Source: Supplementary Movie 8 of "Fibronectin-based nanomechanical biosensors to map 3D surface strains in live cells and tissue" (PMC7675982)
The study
The authors make an ultra-thin, fluorescently labelled fibronectin mesh, lay it on cells or tissue, and follow its deformation by live imaging to measure surface strain.

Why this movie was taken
It applies the mesh (10 µm wide lines, 100 µm spacing) to the upper surface of a contracting monolayer of human stem cell-derived cardiomyocytes (HES3 embryonic stem cells in the text; one figure legend says iPSC). The frames show no cells, only a computed map from wide-field fluorescence images: a single panel with a 5 × 5 grid of mesh squares. Lines are mesh segments between tracked intersections, coloured by length change (red, positive, stretched; blue, negative, shortened). Square fills show area change (red, expansion; blue, contraction). Grey is near zero; the colour bar runs from -0.06 to 0.06. The on-screen title changes during the clip. Printed clock 0.0 to 1.9 s; many of the 192 frames are duplicates. Scale bar 100 µm. Whether the cells were electrically paced here is not stated.

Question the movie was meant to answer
How do segment strain and square area vary across the monolayer and over time as the cardiomyocytes contract?

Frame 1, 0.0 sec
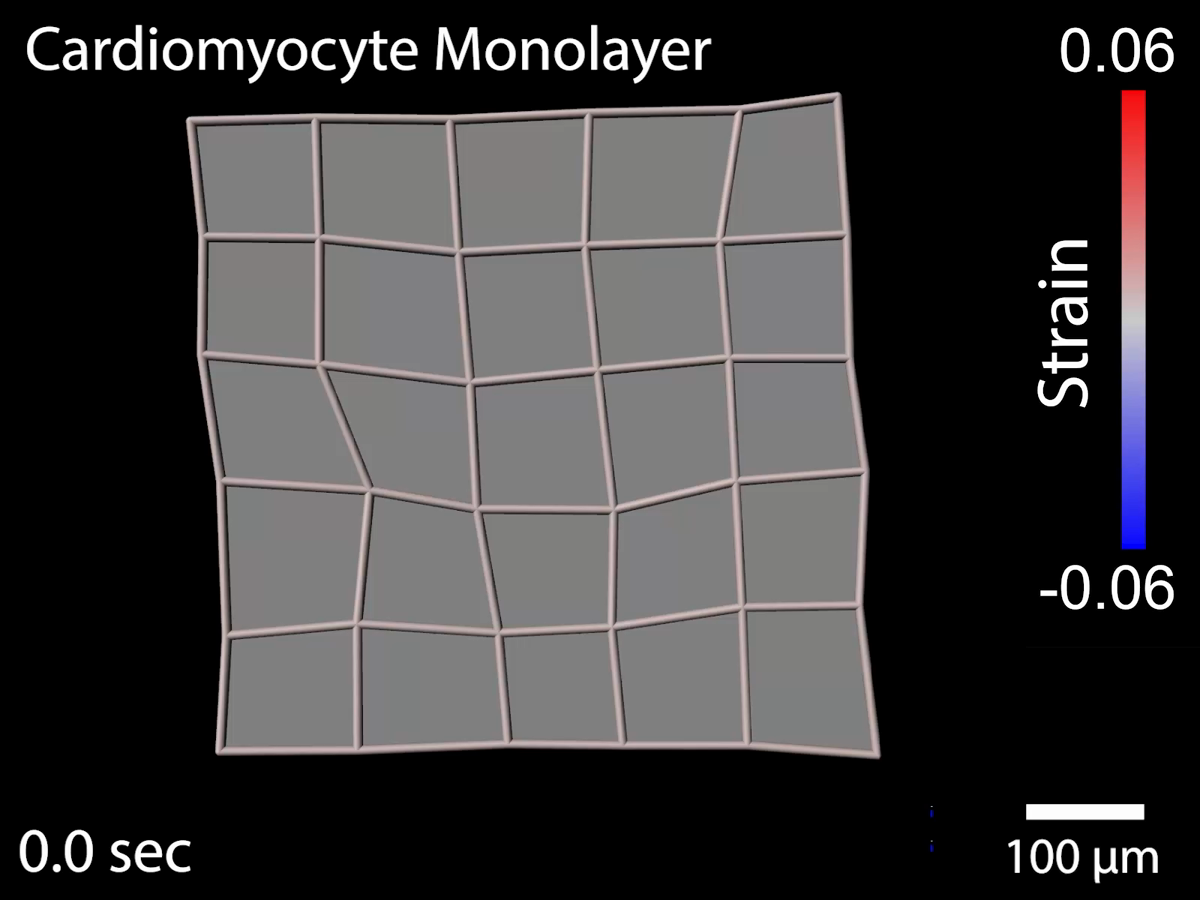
The cardiomyocytes under this map form an electrically and mechanically joined sheet. In such cells, an action potential opens L-type calcium channels, calcium release from the sarcoplasmic reticulum amplifies the signal, and calcium binding to troponin lets myosin pull on actin so that sarcomeres shorten. Calcium is then pumped away and the cells relax. Gap junctions pass the excitation between neighbours, while adherens junctions and desmosomes transmit the force. Stem cell-derived cardiomyocytes are usually immature, with short, variably oriented myofibrils, so one patch may shorten while a weaker or later neighbour is stretched. The fibronectin mesh, probably held by integrins on the upper surface, is carried along by the cells. Its segments report length change along two directions and its squares report local area change, each averaged over roughly 100 µm, which is several cells.

At 0.0 s the sheet shows essentially no strain: every segment and square sits near zero, although a frame used as the reference would read zero by definition. The cells are probably still slack but not electrically quiet. In the paper's calcium movie of this same field (Supplementary Movie 4, matching time base), calcium has already risen in about half of the sheet and is still at baseline around one corner, so force probably lags calcium. The skewed squares and kinked lines are not contraction; they probably record how the mesh settled, or earlier cell pulling. A few strands are torn in that movie, so some segments here report only the spacing of two intersections.

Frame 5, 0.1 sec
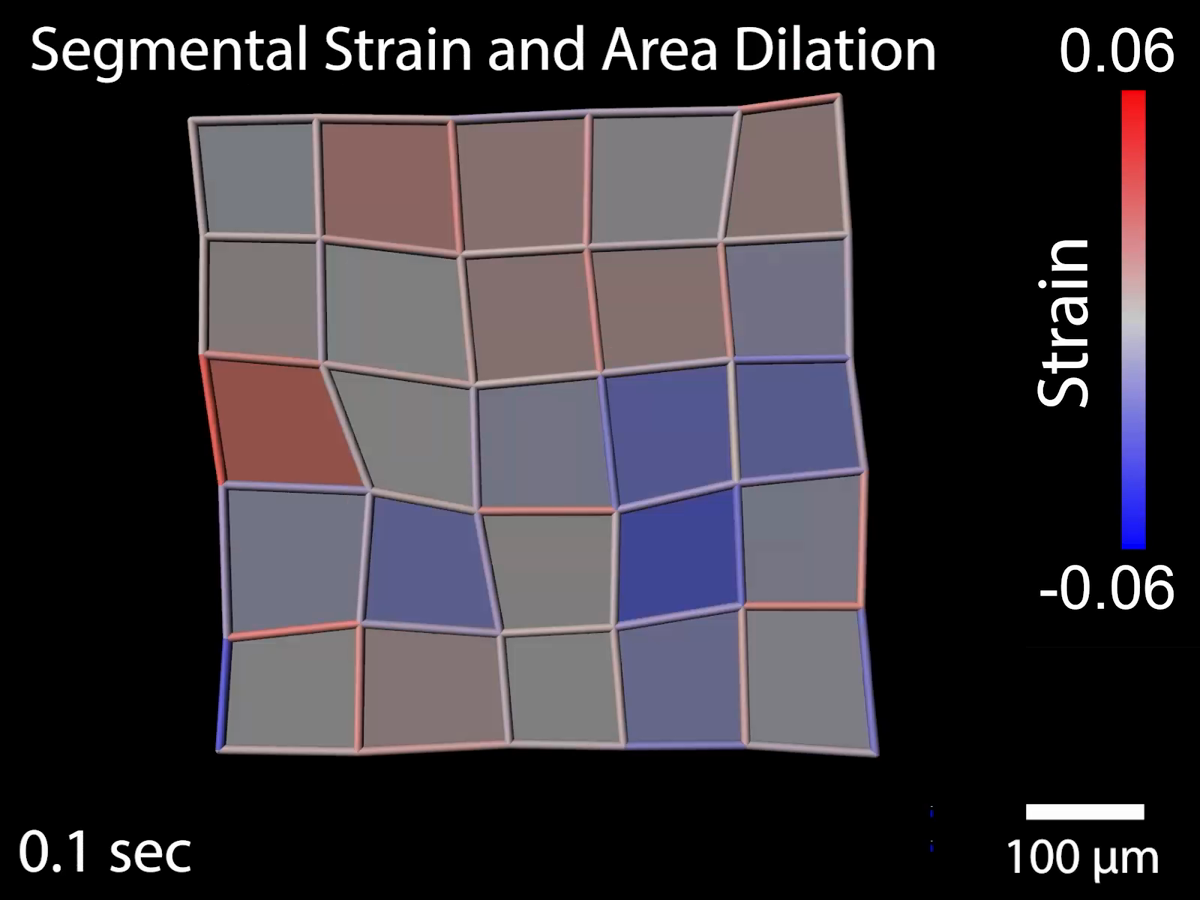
The sheet has begun a beat: within one 0.1 s step its uniform near-zero strain gives way to patches that shrink and patches that stretch. Area loss is strongest in a cluster of adjoining squares, with one interior square at about -3%, and here cells are probably shortening hard. Elsewhere the surface expands, most in one square at the sheet's edge, at about +2%. The whole mapped area shrinks by only about 0.2%, so shortening patches gain length mostly at their neighbours' expense.

Activation order probably contributes to this mosaic. In the calcium movie of this field, pooled over about 14 beats, the cluster's calcium rises about 0.11 s before that in the corner farthest from it and the edge squares beside that corner. Those cells have only just been activated, so they can still be pulled out. The implied speed, roughly 0.4 cm/s, is far below the 20 cm/s reported for a uniform stem cell-derived monolayer (PMC5570338), so conduction through this patchy sheet is probably slow or roundabout. Unequal force, stiffness and myofibril direction may add to the pattern. One corner square keeps nearly constant area while some sides shorten and others lengthen, so strain there is directional.

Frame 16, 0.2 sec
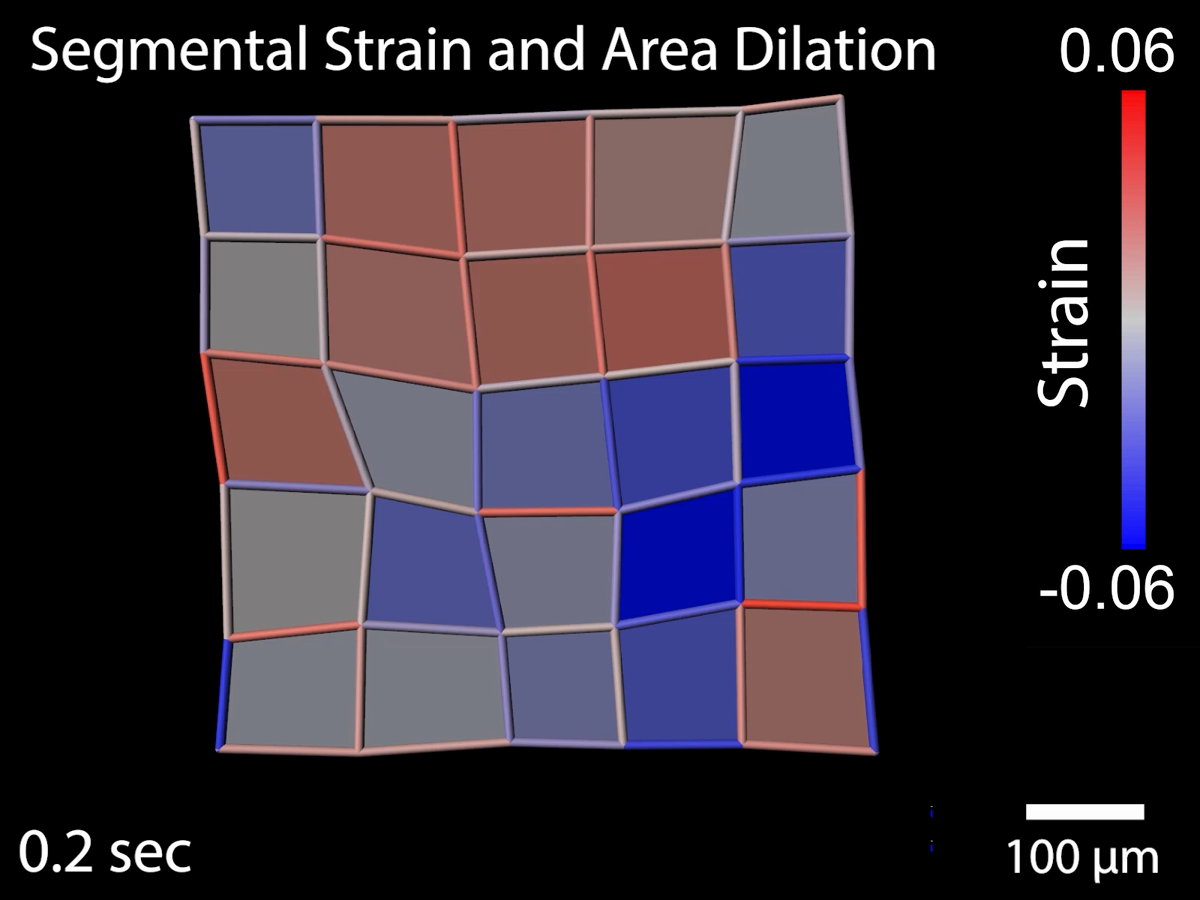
The sheet is now deeper into its contraction, and the regions that began shrinking mostly keep shrinking. Two squares in the main cluster have gone from -2 or -3% to about -6% and nearly -7%, at or beyond the end of the scale. The far corner has now joined, going from near zero to about -2%, as expected if its cells were activated later. Meanwhile most of a neighbouring block has expanded to roughly +1 to +2.5%, which fits weaker or less activated cells yielding as calcium-activated sarcomeres build force next door. Because the main territories stay put and intensify, stable differences in force or stiffness probably act together with the activation delay.

Shortening also differs in direction. One of the strongest squares shortens mainly along one pair of opposite sides, while an adjoining square shortens more along the other axis, probably reflecting differently oriented myofibrils. A square touching both strongest contractors shortens along the sides it shares with them and stretches along the other two, so force changes sharply over about 100 µm. Most of that square shows little calcium transient in the calcium movie, so it is probably deformed largely passively.

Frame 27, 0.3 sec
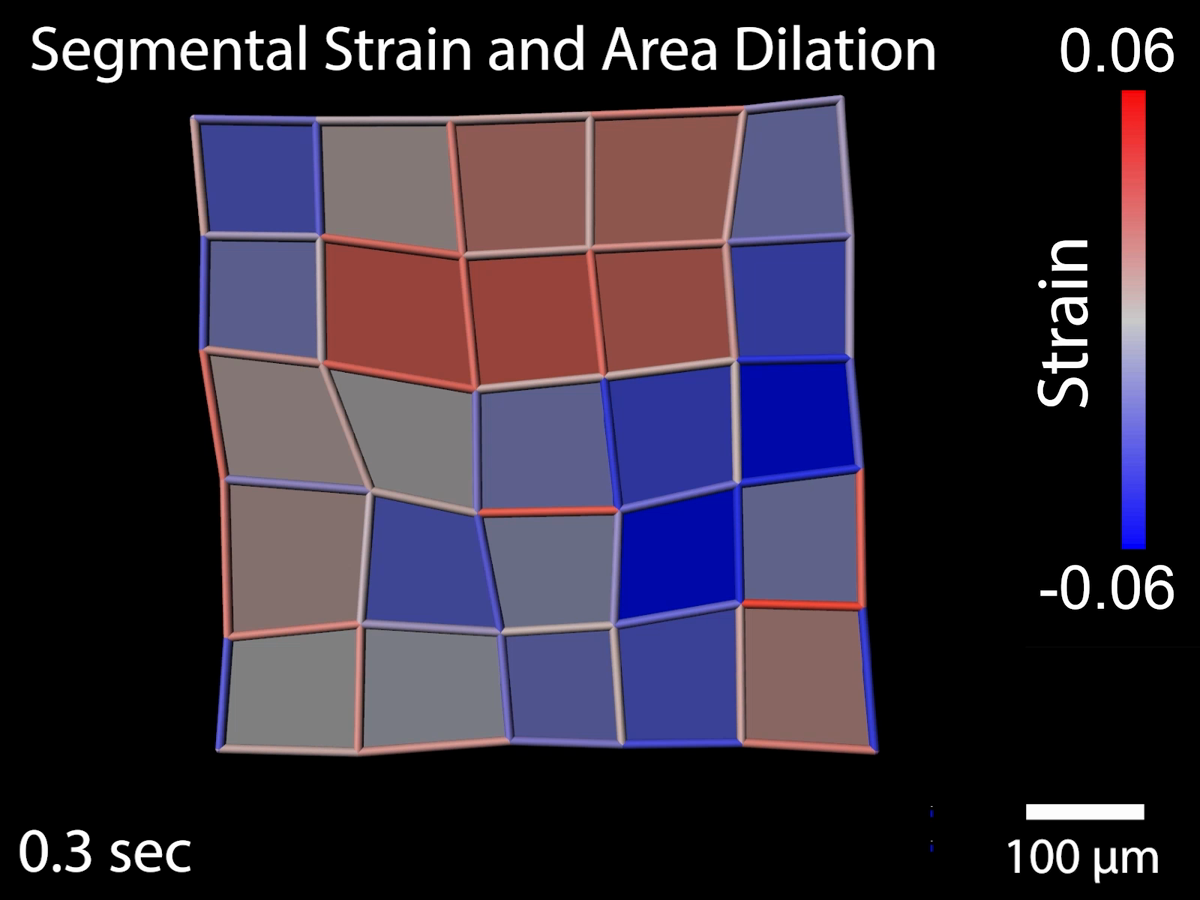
The sheet's strongest contractors are near peak shortening. The main shrinking cluster keeps its territory with only slight further loss, and the outlines of the two deepest squares hold at about -6 to -7%. In the calcium movie of this field, cluster calcium has by now fallen to roughly 55–70% of its transient, so tension is probably outlasting the calcium peak.

The weaker half of the sheet is still rearranging. The far corner square and the edge square beside it each lose about another 1.5% of area, and the side the corner shares with its formerly expanded neighbour shortens further as that neighbour returns almost to its starting area. Stretch now concentrates in adjoining interior squares, at about +3%. Probably the later cells near the corner are now developing force and passing the stretch to more compliant tissue, because calcium there rose later and is still near its peak. Some of the area exchange between adjacent squares could come from 1–2 µm tracking errors at shared intersections. Local timing therefore joins fixed differences in strength as a likely cause of the pattern.

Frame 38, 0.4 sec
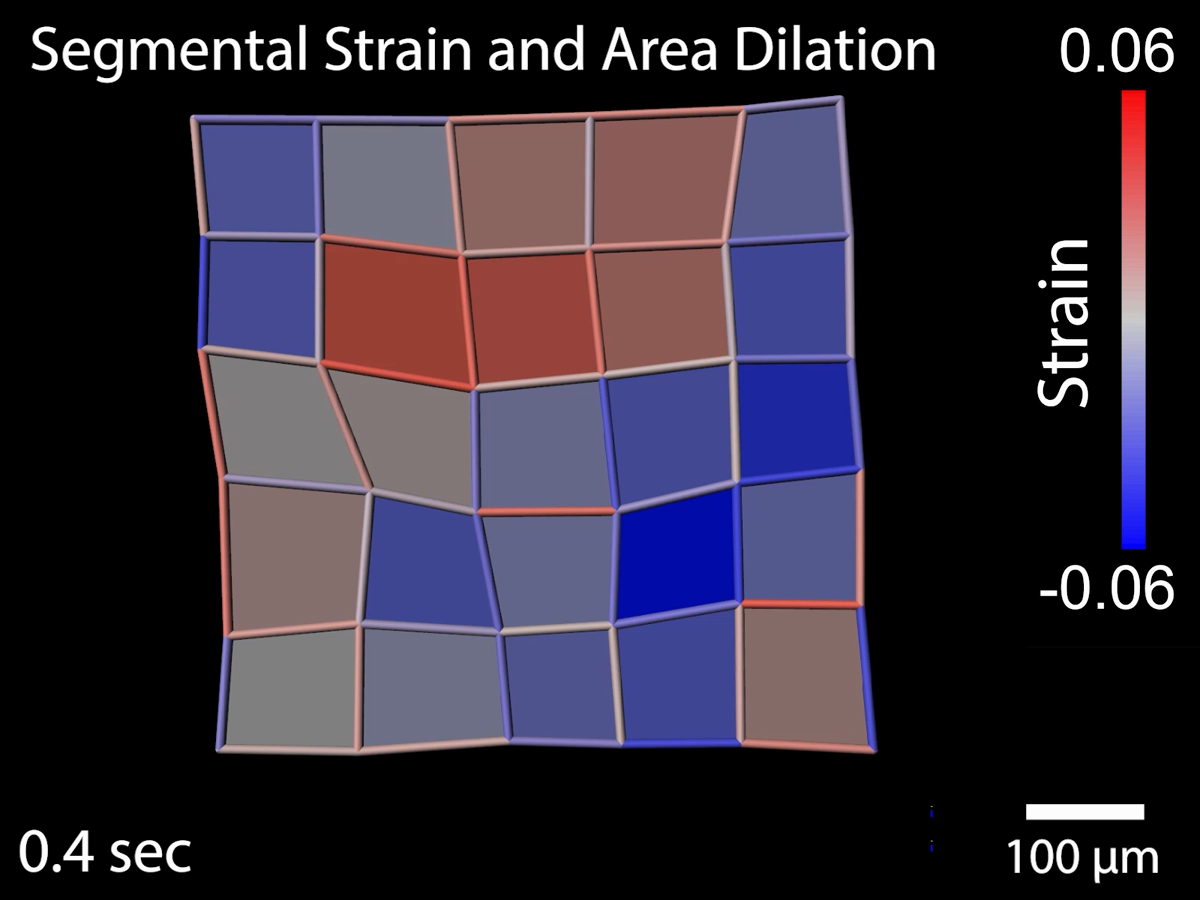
The sheet's main contracting cluster has probably begun to relax. The deepest square at the sheet's edge comes back on scale, to about -4.5%, and its neighbours on two sides each recover up to 1%. The interior contractor stays at the limit of the scale, but its outline recovers from about -7% to -6%. Stretch fades alongside: the expanded interior square bordering this group falls from about +2.5% to under +2%. The mixed square between the strongest contractors loses a little more area as its two stretched sides recoil while its shortened sides remain mostly short. This fits SERCA and sodium-calcium exchange lowering cytosolic calcium, so that cross-bridges detach and elastic structures restore length. The calcium movie of this field shows the fall: cluster calcium is down to about a quarter to a third of its transient.

Relaxation is not uniform. The edge square beside the far corner shrinks by another 1%, its neighbour in the formerly expanded outer row slips just below its starting area, and the most stretched interior square holds at about +3.5%. Cells near that corner are probably still pulling, since their calcium remains at about three quarters of its transient, although 1 µm tracking errors remain comparable to the smaller shifts.

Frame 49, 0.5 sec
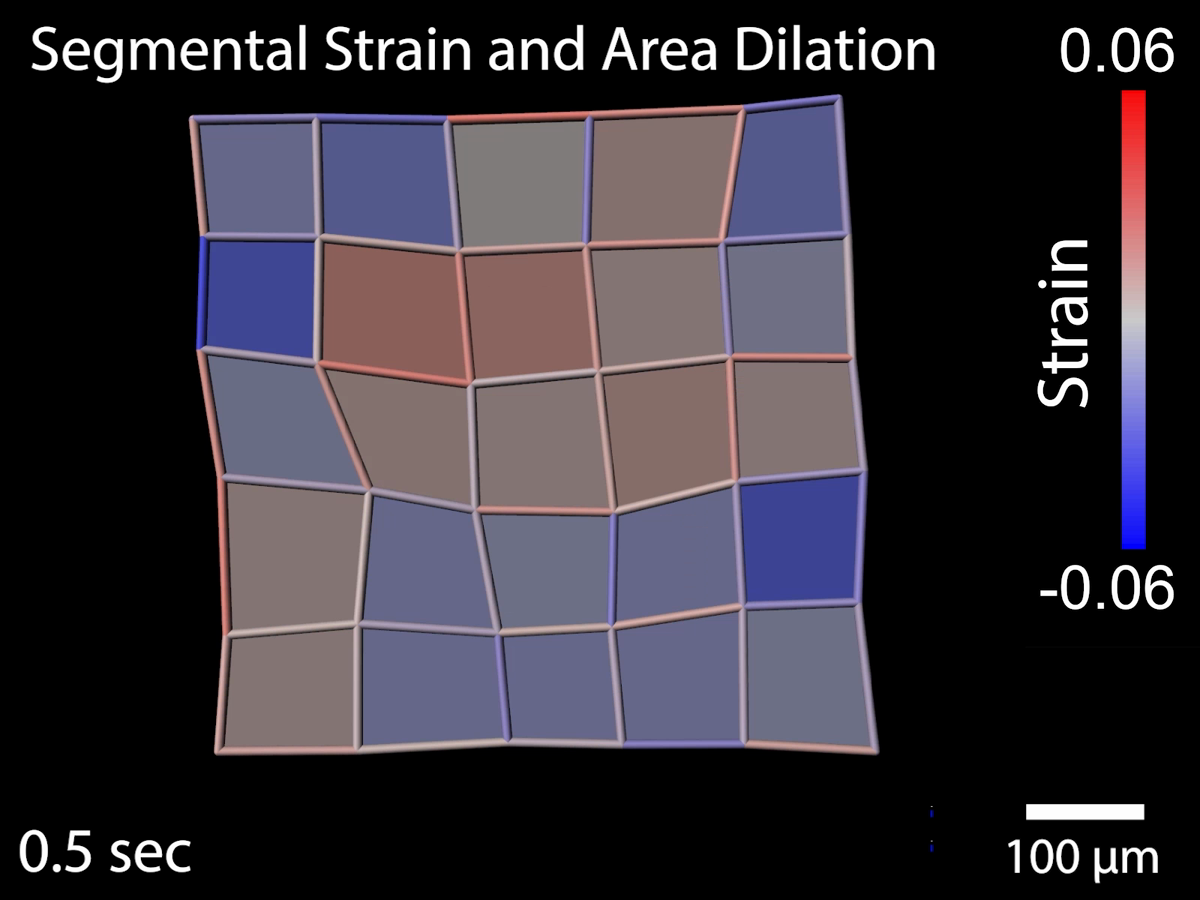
The sheet's strongest contractors have now relaxed abruptly: the deepest square returns from about -6% to -1%, and the deep edge square from -4.5% to just above its starting area. Their stretched neighbours recoil too, from over +3% to about +1.5%, as expected if those cells had been pulled out by the force next door. Cluster calcium is back at baseline in the calcium movie of this field, so myosin has probably detached, letting elastic recoil restore length. Most of the cluster's recovery fits within one 0.1 s step.

Relaxation remains uneven. The edge square beside the far corner holds at about -3%, with calcium still near half of its transient, so cells there may still be pulling. Its neighbour along the outer row shrinks to about -2%: the side shared with the stretched interior square recoils, but the outer side shortens as much, to about -3%, so late active contraction is plausible there too. The mixed square reaches about -3%: its stretched sides now shorten slightly while its shortened sides lengthen. It has probably lost its neighbours' pull; its own few active cells, or tissue outside the map, may hold it short, although tracking error could contribute.

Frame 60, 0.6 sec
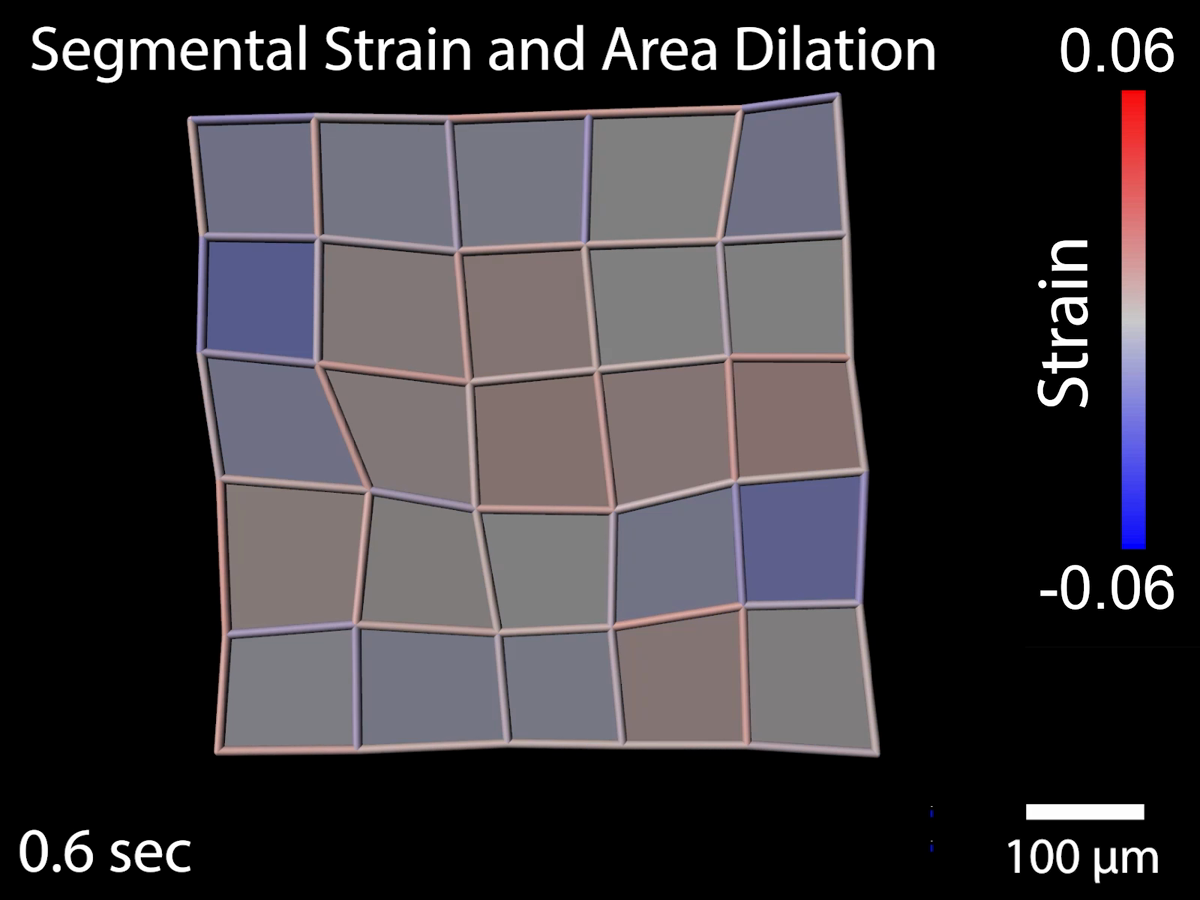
The sheet is now finishing its relaxation, with the late patches following the strong contractors. The edge square beside the far corner and the mixed square both recover from about -3% to -2%, while the two stretched interior squares recoil from about +1.5% to +0.5%. Elsewhere area changes are within about 1%. Loss of shrinkage and stretch together fits cross-bridges detaching in the last active cells, which removes the load on their neighbours. The edge square's lag fits its later calcium rise. The mixed square's calcium is not late, so its lag needs another cause, perhaps slow recoil of mostly passive tissue.

Near the far corner, the edge square's strongly shortened outer side regains over half of its lost length, from about -4% to -2%, as the stretched side in line with it recoils, as expected for tissue linked in series, although one mistracked shared intersection could mimic part of this. A square near the former main cluster goes from about -1% to +0.5%, too small to establish elastic overshoot.

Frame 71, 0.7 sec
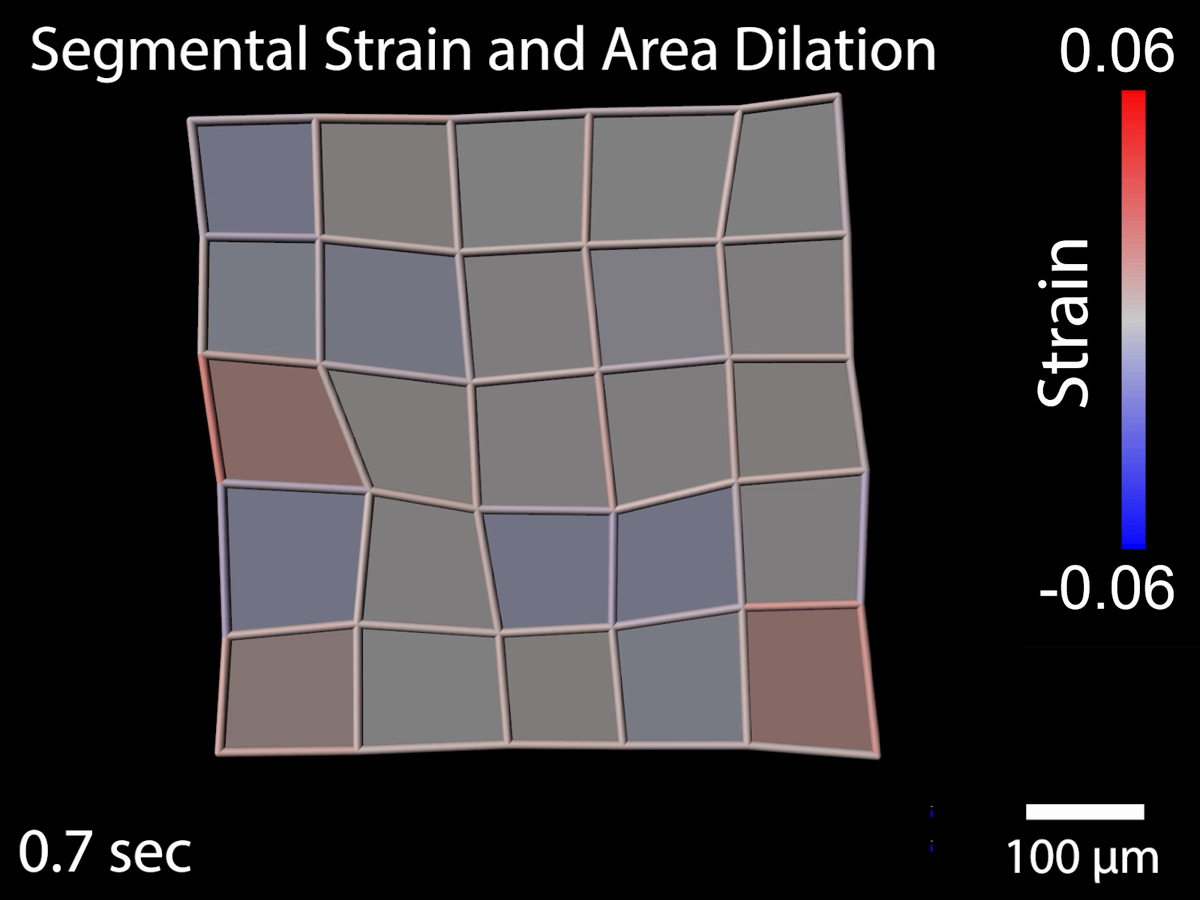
The sheet has now largely relaxed mechanically, about 0.7 s after the reference frame. The last two strongly shrunken patches, the edge square beside the far corner and the mixed square, recover from about -2% to near zero, and the broad interior stretch fades with them. This fits cross-bridge detachment in the late cells removing the last load on their neighbours. The near-complete return suggests that the tissue deformed elastically and the fibronectin mesh followed without much slipping; it also supports 0.0 s having been close to the slack state.

Two small stretches appear at the margins of the map, at about +1% area. In one edge square, the outer side lengthens as the side in line with it shortens, so a shift or mistracking of 1–2 µm at one shared intersection could explain both. A new beat is nevertheless probably starting: in the calcium movie of this field, calcium has already risen again across the main cluster, while it is still at baseline in this edge square. Early cells may therefore be pulling on tissue not yet active, although the strain map alone does not establish it.

